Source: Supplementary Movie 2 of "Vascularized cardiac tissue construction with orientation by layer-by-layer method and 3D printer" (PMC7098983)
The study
The authors build 3D cardiac tissue from human iPS cell-derived cardiomyocytes (line 253G1) and normal human cardiac fibroblasts. The cells are coated with thin fibronectin-gelatin films and seeded together at high density, about three cardiomyocytes per fibroblast. Some tissues are grown inside a narrow rectangular frame of 3D-printed thermoresponsive gel; others are grown without a frame in a 24-well culture insert. The authors compare the two in structure and in movement.

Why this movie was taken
It is the original recording of the unframed tissue (called "uncontrolled" in the paper), the comparison for the framed one. It is a single grey-scale phase contrast view of the tissue with no fluorescent marker; individual cell types are not labelled. Such recordings were analysed by particle image velocimetry, which tracks small image blocks between consecutive frames. The black side bands are padding. Scale bar 100 µm. Culture age, frame interval and playback speed are not stated, and no clock is printed.

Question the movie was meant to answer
Does the tissue surface move and, if so, where in the field, in which directions and with what timing?

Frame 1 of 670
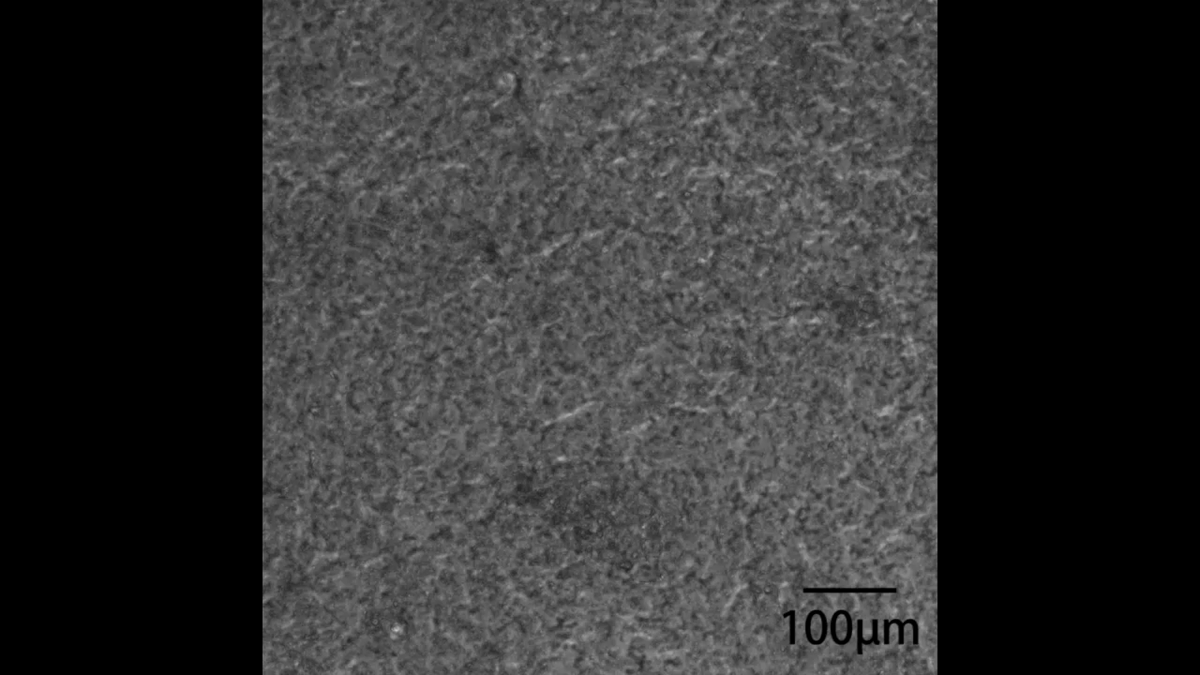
This tissue is a dense sheet of human iPS cell-derived cardiomyocytes mixed with about one cardiac fibroblast for every three of them, stuck together through thin fibronectin-gelatin coats. In such tissues, a spontaneous action potential lets calcium into the cardiomyocyte and releases more from its sarcoplasmic reticulum; the sarcomeres shorten, then relax as calcium is pumped away. Gap junctions can pass the excitation between neighbours, so that many cells contract nearly together. Fibroblasts do not beat, but they supply and remodel matrix and carry tension, and so influence how far a pull travels.

Without a frame, no narrow wall imposes a long axis on the cells. The question is whether the surface moves and whether its pulls share a direction and a rhythm.

For now, the cells form a continuous, confluent layer with no gaps, and phase contrast through the packed, probably multilayered tissue blurs individual borders. A few thin, bright streaks tens of micrometres long, some running roughly parallel, may be elongated cells or matrix bundles, probably a hint of local alignment, but most of the texture has no obvious common axis. One still image cannot show whether the tissue is contracted, relaxed or quiescent; it serves as the position reference for later frames.

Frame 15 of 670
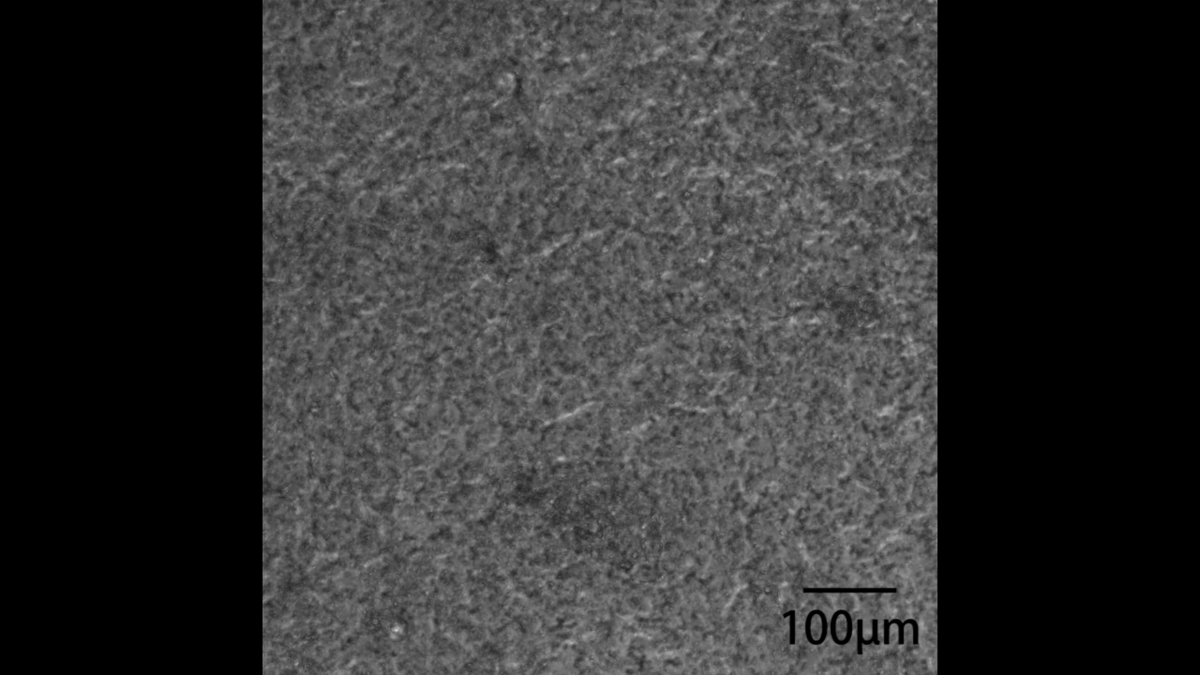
The tissue holds still over these first 15 frames: the elongated bright streaks, the darker patches and the small round bodies keep the same positions, and the spacing between them does not shorten anywhere I can see. The cardiomyocytes are therefore probably in the resting phase between beats, with cytosolic calcium low and the sarcomeres relaxed. A held contraction would also look still, but it is less likely, because the long action potential and refractory period of cardiomyocytes normally prevent a sustained, fused contraction.

This stillness does not show that the tissue is quiescent. The frame interval is unknown, so the stretch may be only a fraction of one beat cycle, and a pull of less than about a micrometre could escape the eye. The slight change in fine grain comes without displacement and is not evidence of movement. The first frame now serves better as a provisional resting reference.

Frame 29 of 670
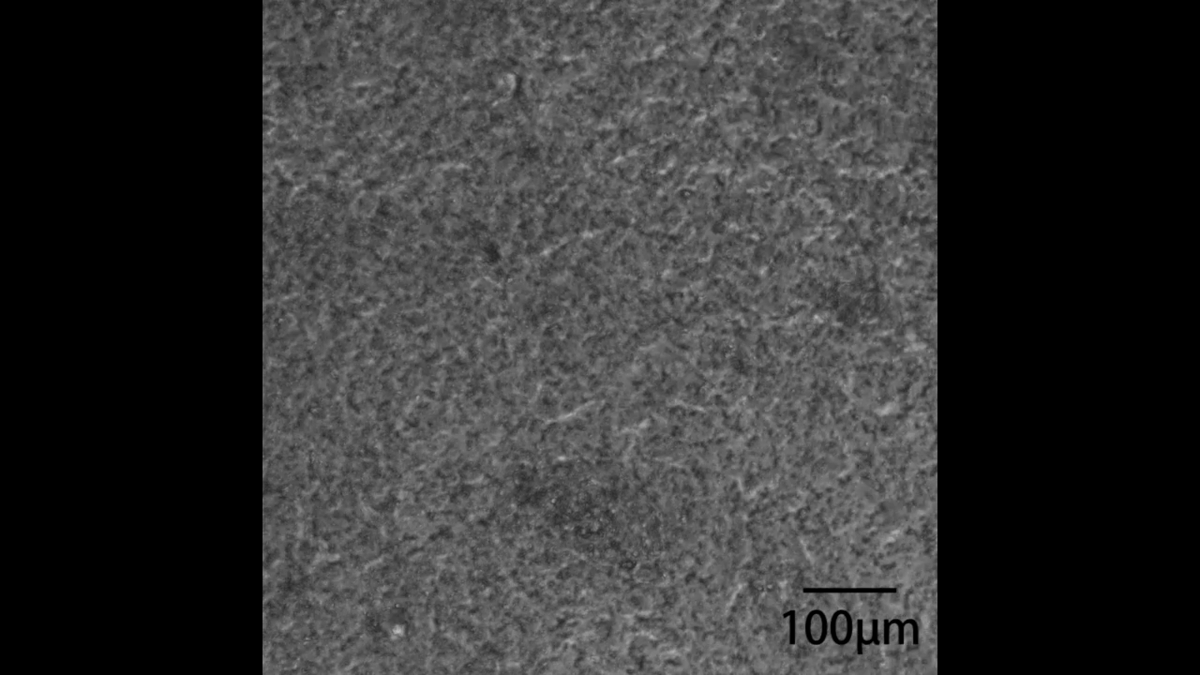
The tissue is starting a contraction. It rests through frame 25, begins to move by frame 27, and by frame 29 is well displaced everywhere, most strongly in the upper right, where short streaks shift toward the top of the field by a few micrometres. After such a long still phase, this abrupt change fits a calcium-triggered shortening of coupled cardiomyocytes better than slow fibroblast crawling or matrix remodelling.

The pull has no single direction. The right side goes toward the top, while the lower left goes the opposite way, down and inward, by less than a micrometre; that small shift is the most advanced at frame 27. The long central streaks, between the two, first give slightly toward the right and move far less. Tissue sheared between regions pulling at slightly different moments would behave like this, although fibres outside the field could also be pulling.

The streaks change appearance as well as position, so the surface has probably also risen or dipped through focus as the cells thickened; compression may exaggerate this. Recovery of the old positions would confirm a beat.

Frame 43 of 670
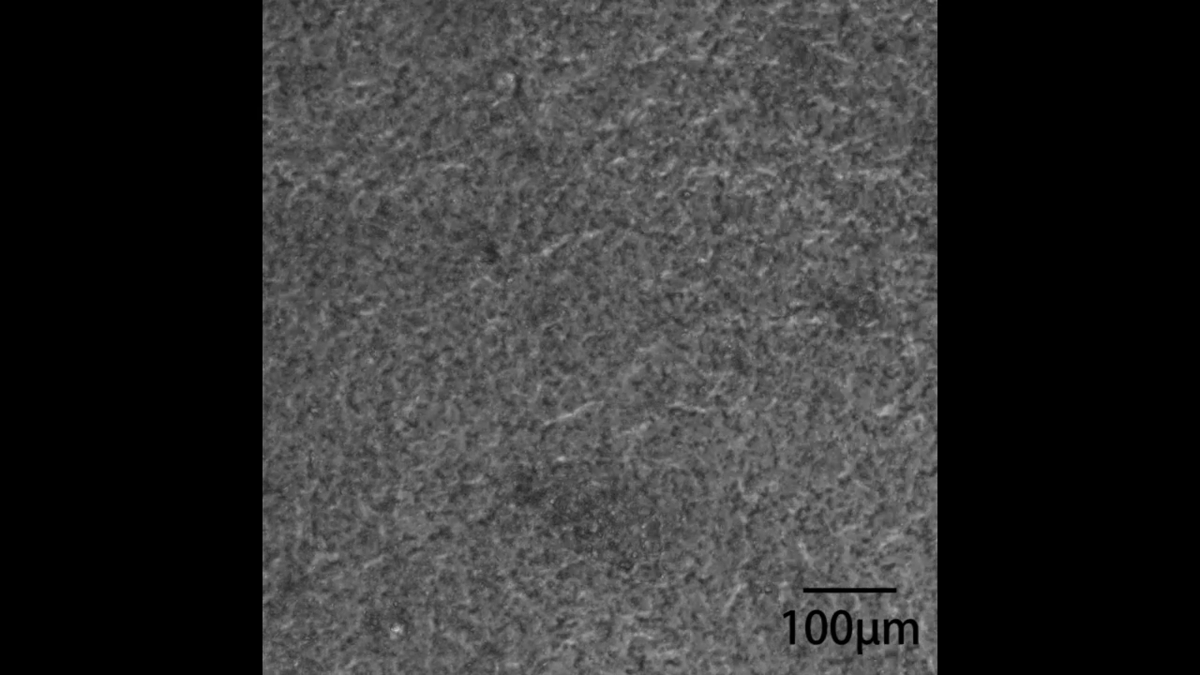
The tissue reaches full contraction, holds it briefly and then relaxes. The right side is still moving at frame 29, keeps its most displaced pattern from about frame 31 to 37, is about halfway back near frame 40, and by frame 43 has nearly recovered its starting arrangement. Short streaks return to their earlier shapes, the dark patch near the right edge drops back from its shift of about 3 µm, and the pale body beside it dims to its resting look. The long central streaks move by less than a micrometre, and the rounded body in the upper left, which brightened during the hold, fades again.

A held phase followed by return fits sarcomeres staying active while calcium is high, then lengthening as it is pumped away. Because structures go back where they came from, this was a beat, not progressive shortening, crawling or remodelling. Recovery starts within a few frames across the field, as expected if one excitation reaches all of it. The strength differs much more than the timing, which points to local force or anchorage, not to separate beats.

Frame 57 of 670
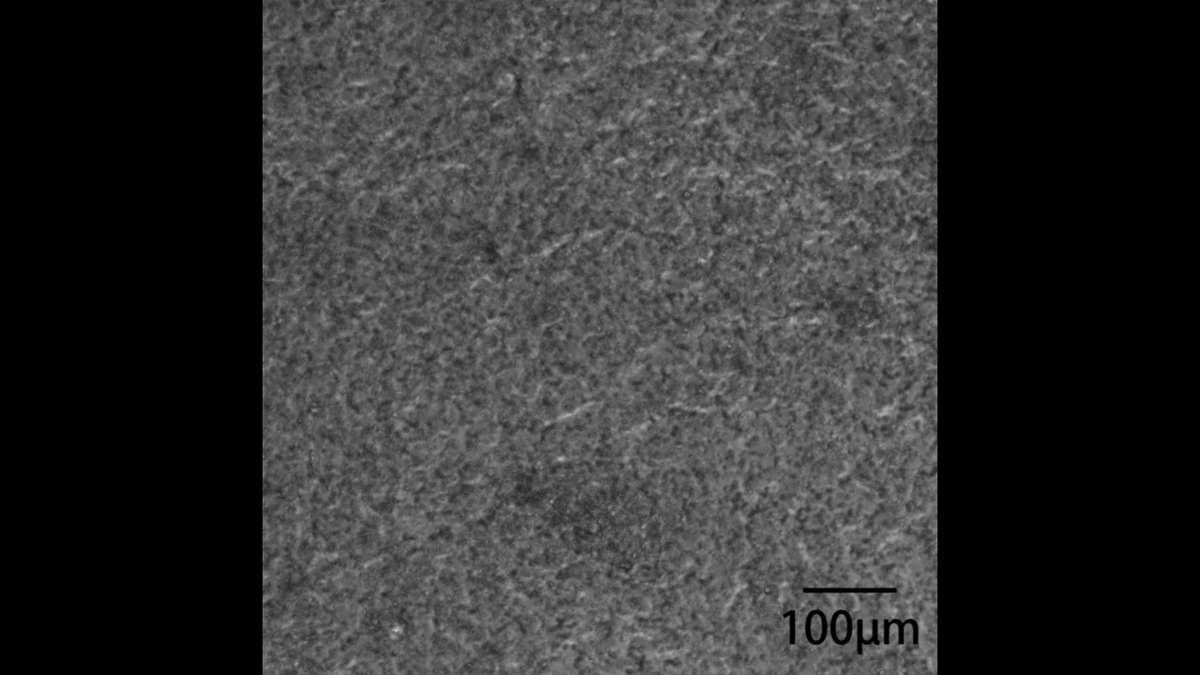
The tissue settles into rest as its cardiomyocytes finish relaxing. At frame 43 the upper right still keeps up to a fifth of its displacement; most of this is gone by about frame 47, the remaining fraction of a micrometre fades over the next frames, and by frame 57 every region lies within about 0.2 µm of its starting place. The contraction therefore left no measurable strain.

Relaxation thus has a fast part and a slow tail. In other iPS cell-derived cardiomyocyte sheets, the fast part has been linked to calcium uptake by the sarcoplasmic reticulum pump and the slow part to sodium-calcium exchange (PMC7511828). The same may hold here, but slow recoil of matrix and fibroblasts would also leave such a tail, and calcium is not imaged.

Between beats, calcium would be back in its store or outside the cell, and the membrane would be ready for the next action potential. The crisper grain is probably compression settling, not cell movement. A repeat of the same movement would show whether this is a rhythm.

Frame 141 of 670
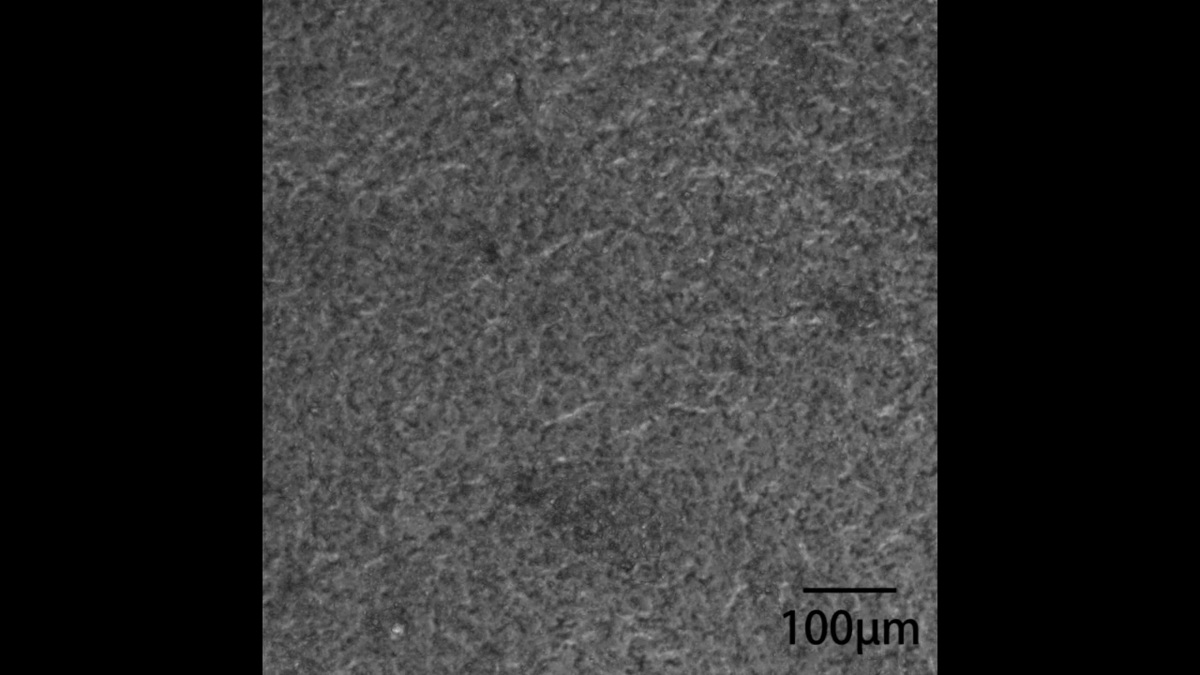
The tissue beats again and recovers, which makes spontaneous cardiomyocyte contraction the best explanation for the movement. The second contraction starts near frame 83 to 84, 56 to 57 frames after the first, peaks at about frame 91 and is mostly undone by frame 97 to 99; the surface then rests to frame 141. The right side again moves toward the top of the field, typically 2–4 µm in its upper part, and the dark patch near the right edge goes about 3 µm up and outward, away from the centre.

The displacement pattern is almost a copy of the first beat: the lower left again slides the other way by under a micrometre, and the central streaks barely move. Such repeatability means that the layout of contracting cells, matrix and anchor points is fixed over this time.

The return to the same positions rules out crawling or lasting remodelling as the cause. Two beats cannot yet establish a rhythm. Stronger contraction, looser attachment or a pull from outside the field could explain the unevenness; none is directly shown.

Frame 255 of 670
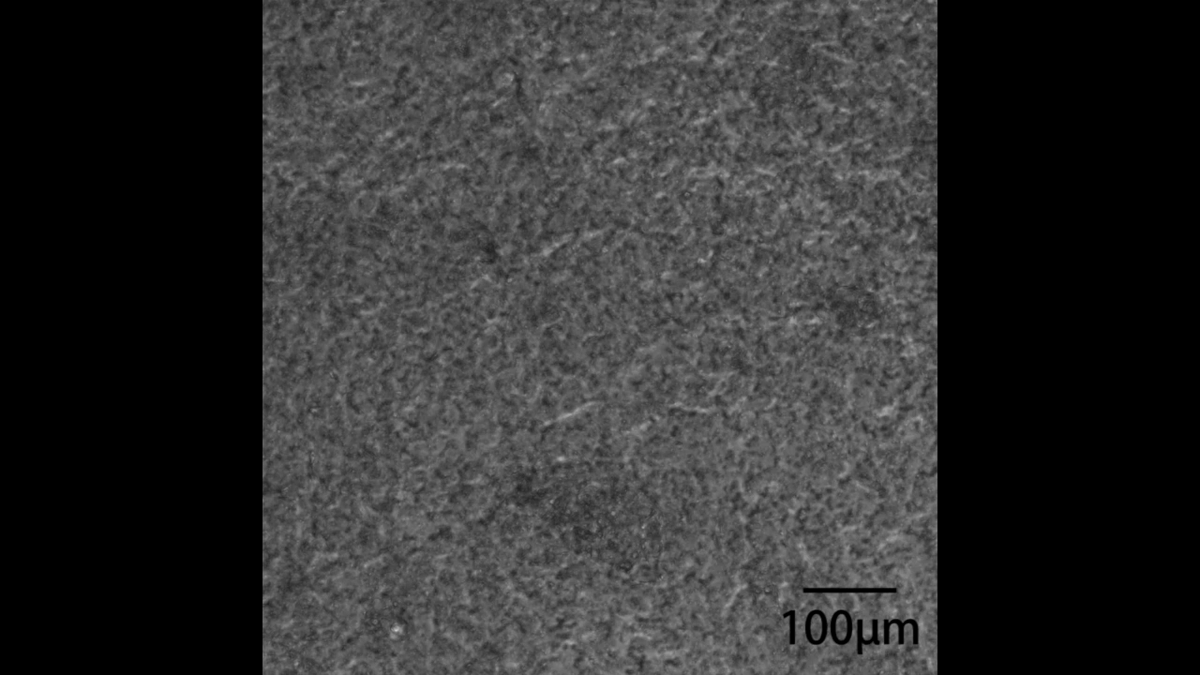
The tissue keeps beating, twice in this stretch, and returns to the same resting shape each time, so contraction leaves no lasting strain. One contraction runs from about frame 142 to 155 and the next from about frame 201 to 214; at frame 213 the surface is still partly displaced, and it is at rest again from about frame 219 to 255. Matrix, cell attachments and titin inside the sarcomeres probably act as the springs that restore this length.

The upper right moves toward the top of the field by a median of about 2.4 µm in both beats, and the long central streaks by well under a micrometre. The distribution of motion is the same as before, although its cause is unresolved.

Four onsets are now 56–59 frames apart. That supports a steady rhythm, as expected from spontaneous firing of immature cardiomyocytes. Each displaced state lasts about 12–13 frames, so the cells spend nearly four fifths of each cycle relaxed.

The rounded body in the upper left slowly loses brightness at rest, while the tissue around it keeps its pattern; it may be a loosely attached cell tilting or leaving focus.

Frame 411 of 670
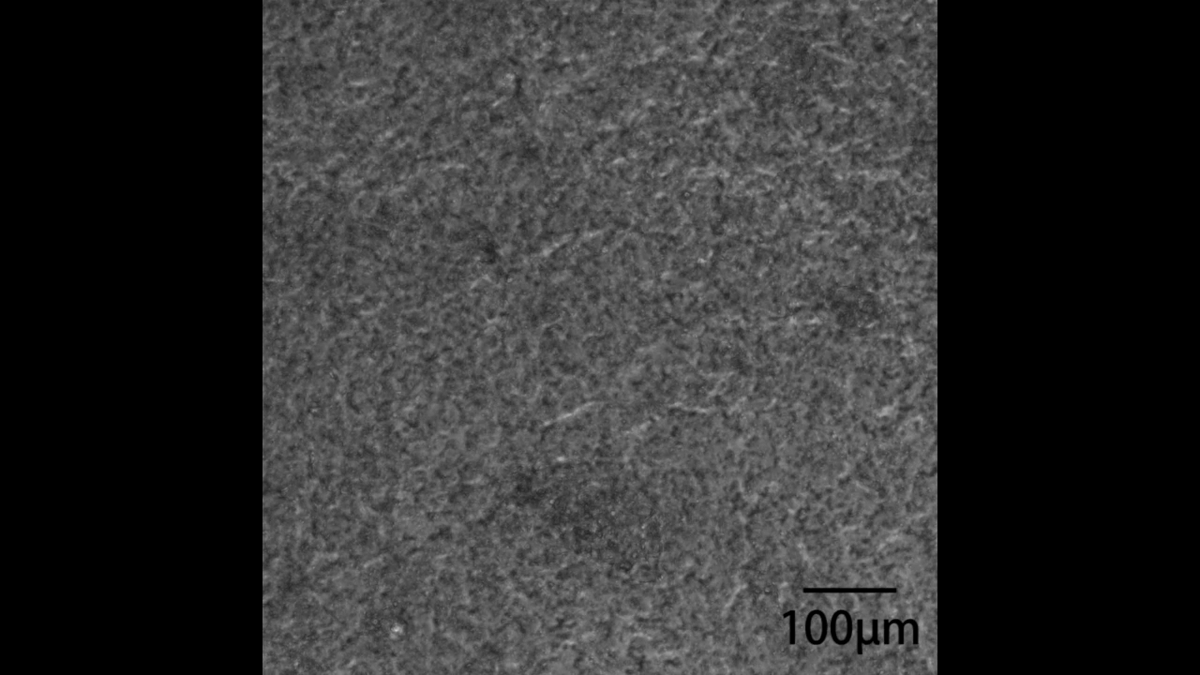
The cardiomyocytes beat three more times at the same pace, and the tissue relaxes to the same resting shape, so neither pacing nor contraction has run down. Contractions begin near frames 260, 318 and 374 and are half recovered near frames 273, 331 and 387. Onsets stay 56–59 frames apart, and each displaced state lasts about 12–13 frames. The upper right shifts about 2.4 µm toward the top of the field each time, as in the earlier beats.

The small differences between intervals, about a frame or two, are no larger than the timing error. Such regularity supports a steady pacemaker, though its location is unknown. The same unevenness in every beat suggests a fixed pattern of coupling, attachment or active cells.

The rounded body in the upper left is the exception. At rest it keeps fading until about frame 310, and by frame 411 a bright cap dominates one side while a second bright spot is only starting to appear. The surrounding surface does not change, so this concerns one body on or in the tissue, probably a cell shifting in shape, tilt or depth over several beats.

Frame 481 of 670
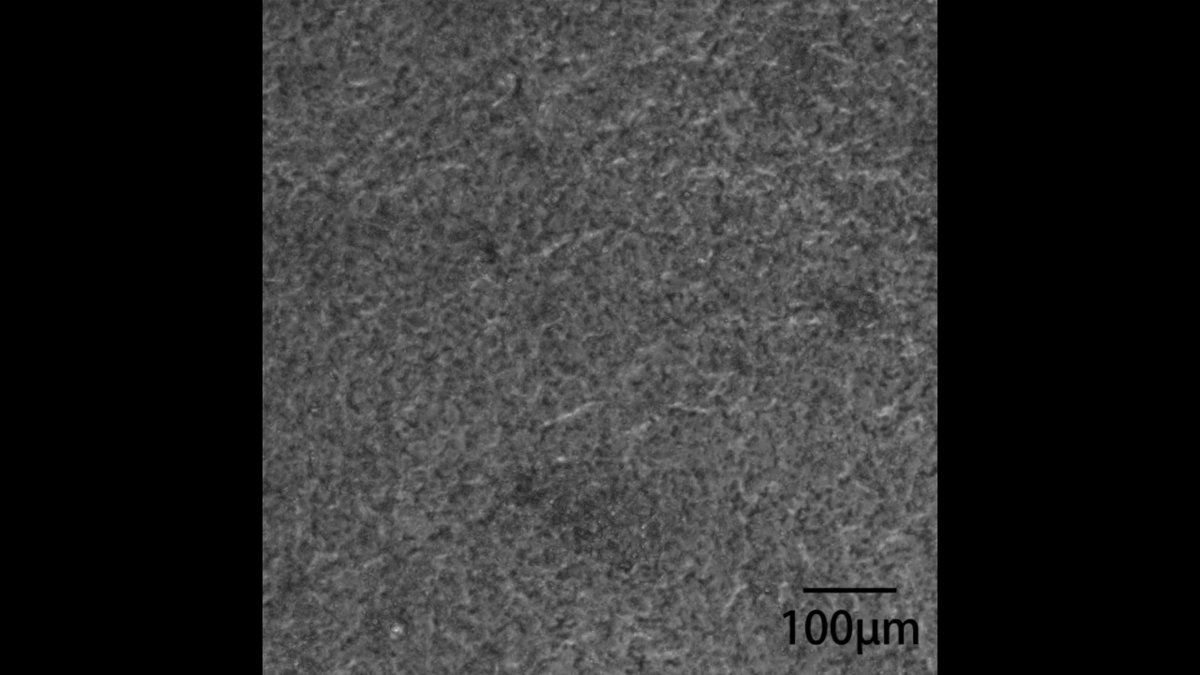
The tissue completes another beat in the same region and relaxes fully, so its cardiomyocytes are still excitable and clearing calcium between contractions. The contraction starts near frame 430, is half undone near frame 443 to 444, and the surface rests from about frame 450 to 481. The onset comes 56 frames after the previous one, with no slowing.

The contracted tissue shows a gradient. The upper right and the right edge shift 2–4 µm, the pale body near the edge about 3–4 µm and the dark patch beside it about 3 µm, mainly toward the top of the field and slightly outward. A small ring-like body nearer the centre shifts about 2 µm, and the long central streaks less than 1 µm. The tissue between the centre and the upper right is therefore stretched while the beat lasts.

The strongest pull probably lies near that corner or beyond the field, with the calmer tissue acting as a load or firmly anchored. The left could still contain active cardiomyocytes whose opposing pulls cancel, and without a calcium signal this movie cannot separate these possibilities.

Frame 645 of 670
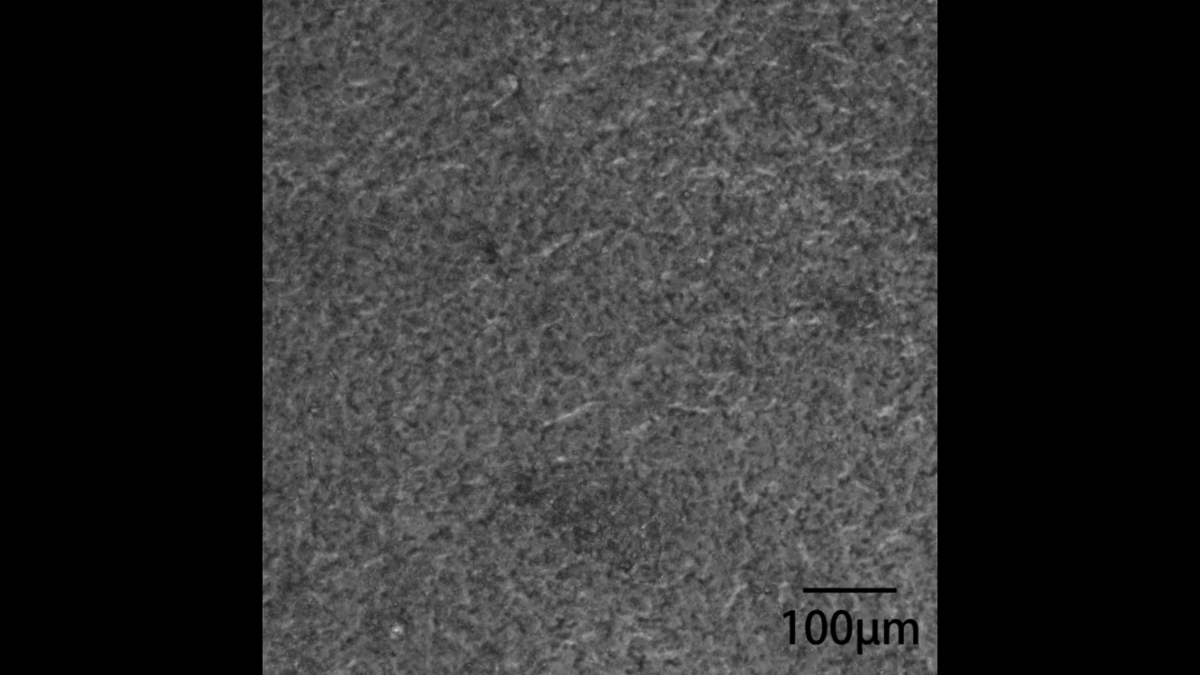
The tissue beats three more times in the same way and relaxes to the same resting shape. Contractions start near frames 488, 545 and 604 and are half undone near frames 500, 559 and 617, so the surface is still returning at frame 617 and rests again by about frame 625. The pale body near the right edge shifts about 3–4 µm, the ring-like body about 2 µm and the central streaks less than 1 µm, so the gradient recurs unchanged.

Over ten cycles, onsets average 57–58 frames apart without drift. This is consistent with one stable pacemaker driving coupled cardiomyocytes, although the pacemaker itself is unseen. The displaced phase lasts about 12–13 frames, a little over a fifth of the cycle, leaving time to clear calcium.

The upper-left body brightens again but does not regain its earlier form: its bright mass now sits along the opposite flank, joined by a continuous bright line to the short streak beside it. Neighbouring tissue keeps its pattern, so this is a slow local change, probably a loose cell rolling, spreading or shifting in depth, and not simply a reversed tilt.

